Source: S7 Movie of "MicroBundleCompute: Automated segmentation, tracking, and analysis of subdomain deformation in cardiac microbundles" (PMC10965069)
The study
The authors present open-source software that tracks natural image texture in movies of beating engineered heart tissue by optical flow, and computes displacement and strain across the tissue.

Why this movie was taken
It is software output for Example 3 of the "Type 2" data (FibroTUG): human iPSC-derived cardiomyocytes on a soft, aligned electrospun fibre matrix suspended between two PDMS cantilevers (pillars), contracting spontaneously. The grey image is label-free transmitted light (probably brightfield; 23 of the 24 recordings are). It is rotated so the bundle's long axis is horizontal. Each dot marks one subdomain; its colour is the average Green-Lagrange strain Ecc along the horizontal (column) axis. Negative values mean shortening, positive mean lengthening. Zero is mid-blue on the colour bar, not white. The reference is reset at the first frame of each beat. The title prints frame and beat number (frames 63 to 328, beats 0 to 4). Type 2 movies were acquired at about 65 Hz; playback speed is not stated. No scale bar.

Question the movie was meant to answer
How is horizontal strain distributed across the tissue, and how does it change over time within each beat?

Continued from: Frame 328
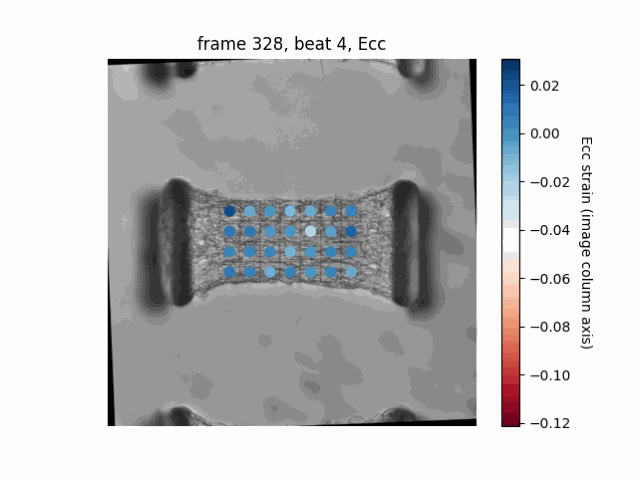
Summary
Human iPSC-derived cardiomyocytes beat together on a soft fibre matrix, working against two elastic pillars. Excitation normally raises calcium, myosin shortens the sarcomeres, and the pillars and matrix re-lengthen cells as force falls. Only the mechanical result is imaged here. The tissue fired five spontaneous beats, with onsets at frames 77–78, 131, 184, 237 and 291. The cycle was therefore 53–54 frames, about 0.82 s or 73 beats per minute (65 Hz assumed). In each beat, most subdomains began shortening within a few frames and peaked at roughly 4–8% about 200 ms later (near frames 90, 143, 196, 250 and 303). Most then released within 45–90 ms as the pillars sprang apart. The upper-edge middle was stretched early, shortened last and released early; its neighbour toward the far pillar shortened late and also relaxed late. The tissue then rested until the next beat. Local force development and relaxation therefore differ consistently within one synchronised tissue, probably through calcium handling, myofilament properties or the pull of neighbours in series.

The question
Strain is uneven in space, and its pattern recurs in every beat. Near peak, most subdomains are 4–8% short, while one upper-edge site reaches 11–12% (still 11% at frame 252). During the rise, the site beside it stretches by 2–3% (frames 81, 134, 187, 241, 293; still stretched at 189) before shortening to about 5%. The next site reaches about 8% late and releases late, still holding about 7% at frame 95 when most of the sheet is at 1–3%. The late sites reach half their shortening about 45–60 ms after the rest of the sheet. Strain returns near zero between beats, apart from small fixed residuals of about 2% that are probably tracking bias (frame 328). The movie answers the question clearly for horizontal strain in the central tissue. It answers only partly overall: ends near the pillars are unsampled, and each beat's zero is imposed.

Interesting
1. Cells at the late upper-edge site and just beneath it shorten late and release about 40–55 ms late in all five beats. This could mean a delayed or prolonged calcium transient, slower crossbridge cycling, or a weaker region that shortens only as its neighbours yield. I am fairly confident of the lag, but not of its cause. Conduction delay alone looks unlikely: at roughly 10 cm/s, as in iPSC-cardiomyocyte monolayers (PMC7844414), the impulse would cross the sheet within about one frame. Simultaneous voltage, calcium and strain imaging, with pacing from each end, would test this.

2. Late shortening and late release are separable. The upper-edge middle is pulled out before it shortens, yet it reaches resting length or slightly beyond while its neighbours stay short. Cells in series probably trade length, wasting some shortening internally, and stretch may hasten release, as in rat trabeculae (PMC10911597). I am moderately confident, because tracking error at a shared boundary can mimic opposite-signed pairs. Sarcomere-reporter imaging, or retracking with shifted subdomains, would test this.

3. Beats keep nearly the same interval and sheet-average peak strain (about 6%), with no alternans. This suggests a stable pacemaker and balanced calcium cycling, and fits calcium imaging of similar tissues, where soft aligned fibres between soft posts gave the most regular beats (PMC11653763). Five beats still give only moderate confidence. Longer recordings, faster pacing and partial SERCA inhibition would probe that reserve.

